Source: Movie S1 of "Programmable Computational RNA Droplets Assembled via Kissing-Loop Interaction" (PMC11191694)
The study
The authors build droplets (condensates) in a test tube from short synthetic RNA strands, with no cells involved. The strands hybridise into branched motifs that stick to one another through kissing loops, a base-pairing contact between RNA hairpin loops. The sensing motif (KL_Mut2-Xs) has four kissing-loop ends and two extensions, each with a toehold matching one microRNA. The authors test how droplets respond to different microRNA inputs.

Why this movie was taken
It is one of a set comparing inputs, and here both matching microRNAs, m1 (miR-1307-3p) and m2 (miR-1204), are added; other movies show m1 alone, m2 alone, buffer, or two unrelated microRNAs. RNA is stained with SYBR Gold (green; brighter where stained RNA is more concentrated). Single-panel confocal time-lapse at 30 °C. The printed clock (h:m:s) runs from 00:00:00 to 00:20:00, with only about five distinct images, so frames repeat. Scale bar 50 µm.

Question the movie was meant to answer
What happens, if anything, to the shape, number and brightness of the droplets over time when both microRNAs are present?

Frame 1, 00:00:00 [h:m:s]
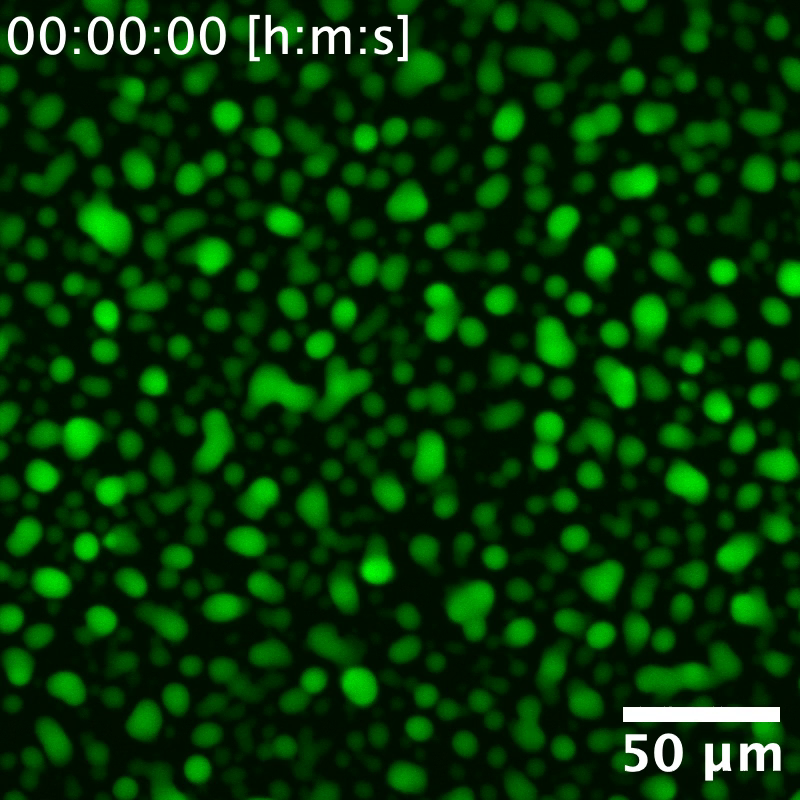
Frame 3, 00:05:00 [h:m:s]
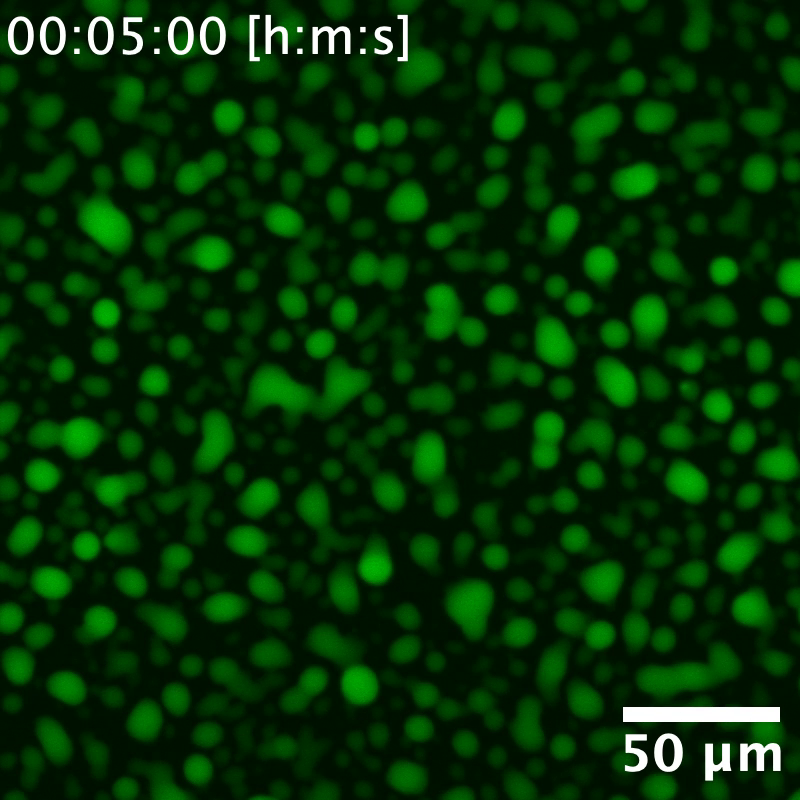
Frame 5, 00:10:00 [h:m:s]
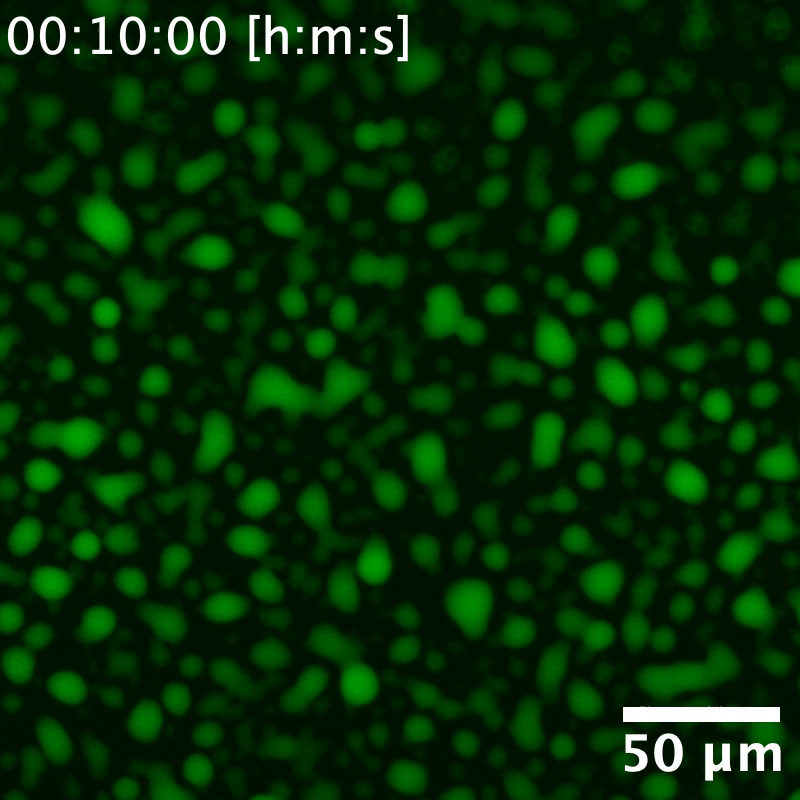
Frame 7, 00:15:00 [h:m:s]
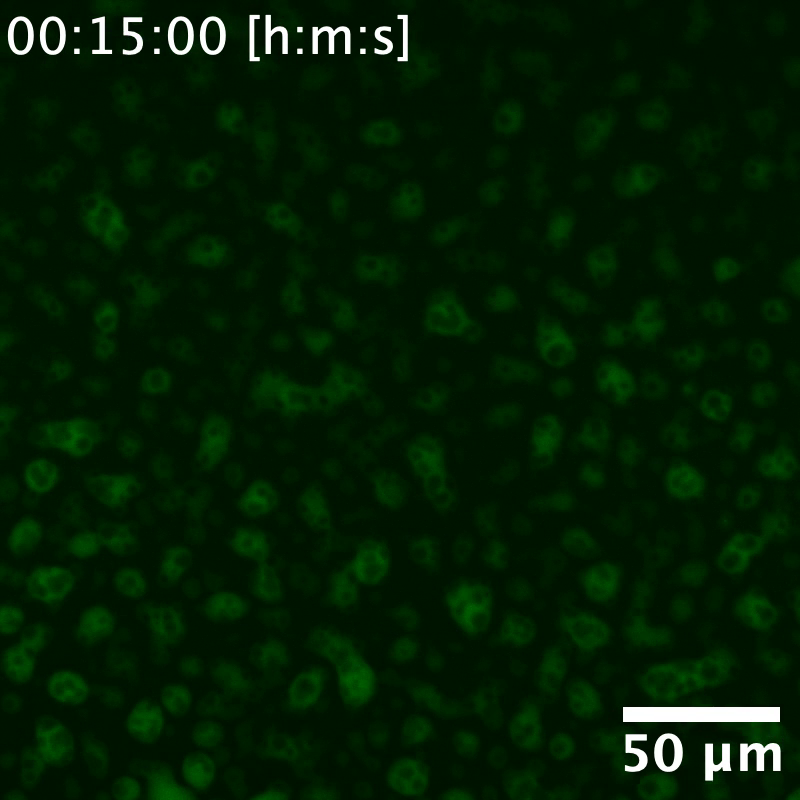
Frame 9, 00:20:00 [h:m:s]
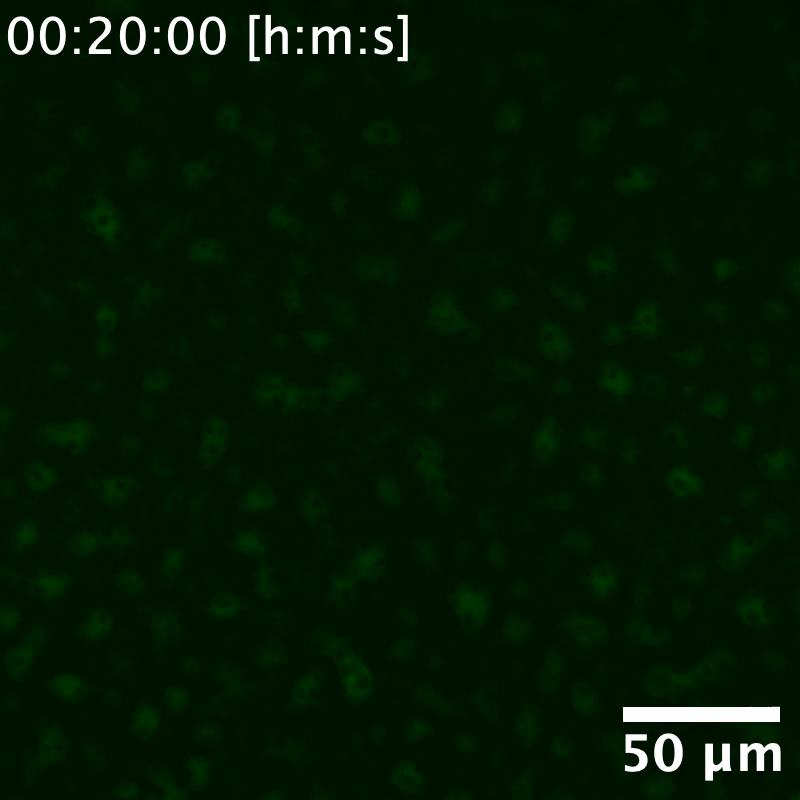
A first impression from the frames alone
Droplets hollow out from within before they shrink. Seen: droplets smooth at 00:10:00 are rings or foam with round RNA-poor pockets at 00:15:00, at the same positions and with outlines only modestly smaller. Inference: failure is not simple erosion from the surface. Inputs may penetrate the network and cut motifs throughout, with freed strands or water collecting in pockets faster than they escape. Alternatively, a partly invaded network of lower valency may itself demix into dense and dilute phases. The background predicts a response to the inputs but not this route. The earlier notes report hollowing with one single input as well, so vacuoles probably mark partial loss of connectivity rather than two-input logic. They also cite similar vacuoles in enzyme-cut DNA nanostar droplets.

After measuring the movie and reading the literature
Dissolving RNA droplets open internal holes
When both matching microRNAs are present, many of the larger RNA droplets turn into rings and foams with dark pockets while they dim and dissolve, which the paper itself reports as "boiling-like pore formation".

First, what cannot be tested: there is no z-stack, labelled microRNA or imaging faster than 5 min, so why pockets form, and whether inputs act throughout a droplet, stays inference.

What is seen: with both microRNAs, droplets mostly smooth at 10 min contain closed dark pockets at 15 min at the same positions. Pits appear in 67 of 222 droplets, from 0 of 222, and in 31 of 98 large compact ones; frame drift is at most 0.2 px. The share rises from 7% of the smallest quartile to 57% of the largest, although small pockets are harder to resolve. 'Nearly all larger droplets' is therefore more than the strict count supports.

'Before they shrink' is not supported. By 15 min outlines are at 0.80 of their 10 min area and most brightness is gone. Some small droplets near the top already have pockets at 10 min, which the detector missed. A core-to-rim ratio did not detect the foam at all.

The effect repeats in one of four other movies: m2 alone, 84 of 196 droplets at 35 min. It is absent with m1 (0/191), buffer (0/173) and unrelated microRNAs (0/179) at every time point. It thus marks neither two-input logic nor any single input; why m1 fails to produce it is unexplained. The paper's unreacted droplets also form rings at 35 °C. Weakened cohesion followed by internal demixing fits best, but trapped-strand osmosis is not excluded, and outlines shrink with both inputs while growing with m2.

The authors report the event: 'boiling-like pore formation across the droplets (see Movie S1)', read as nonequilibrium restructuring, with osmotic pressure invoked for m2. Vacuoles are also published for enzyme-cut DNA droplets, ribozyme-cut RNA droplets and mutant RNA droplets. The finding is already in the source paper.

Two leftovers are minor. In the m2 movie hollowing moves bottom to top between 25 and 35 min. With both inputs, dimming is graded top first (rho 0.90), but pit counts are not, so a hollowing front is seen in one movie only; the other three show top-bottom differences of about 0.03 or less. One-sided delivery of input would explain it, against the stated premixing; this is untested, from one field per condition. Second, the m2 pores called transient persist to 60 min (73 of 196), and similar holes appear after one day in Fig. S9c.

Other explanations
1) Osmotic inflation by trapped freed strands, as modelled for enzyme-cut DNA nanostars. For: m2 thin shells and outline growth. Against: outlines shrink with both inputs; heat alone makes rings. Untested directly; about 35%, overlapping the best explanation. 2) Surface dimples, wetting gaps or separate fragments seen in one plane. For: no z-stack; ragged late foam. Against: closed circular shells with several lumens. About 10%. 3) Focus, bleaching, drift or display. Against: 0 pits in 543 droplets of m1, buffer and m3+m4 followed over 13 times; drift at most 0.2 px per step in the main movie and 0.5 px in m2. Under 3%. 4) Stage over-heating alone. For: 35 °C rings. Against: three movies described as 30 °C stay pit-free; opposite gradients across 250 µm are unlikely thermally (inference). About 5%. 5) Surface erosion as the sole route: argued against by internal pockets, though erosion in parallel is allowed.

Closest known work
Nearest: PMC11191694 (opened; source): same pores in the same movie, same broad cause. Left over: counts, size trend, and the gradient across the field. PMC10275875 (opened, passages): enzyme-cut DNA nanostar droplets grow and burst vacuoles, in certain larger droplets, from trapped fragments; same look and size bias, different trigger. PMC12887606 (opened, passages): four-arm RNA droplets show occasional transient vacuoles while shrinking under ribozyme cleavage; same material class, different trigger. PMC13680278 (opened, passages): kissing-loop RNA droplets with long-lived vacuoles from mutant nanostars; resembles the lasting m2 state, without strand displacement.

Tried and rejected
Core-to-rim brightness ratio: went against hollowing in the main movie (median rose 1.41 to 1.50 at 15 min; only 7% below 1) because multi-pocket foam keeps bright walls near the centre; in m2 it fell to 1.16 with 30% below 1. Closed-pit counts were used instead. Pit counts by height did not support a front in the main movie. The detector missed early pockets seen by eye. First segmentation run and first drift run crashed; drift was completed in a check. Buffer had one 1.3 px shift in its first step. Outline areas after about 40 min are unreliable as signal nears background. All movies dim between 0 and 5 min (step ratio 0.62-0.76), so that first drop is not input-specific. 'Hollowing marks two-input logic' rejected by m2-only and 35 °C; 'any single input hollows' rejected by m1-only.

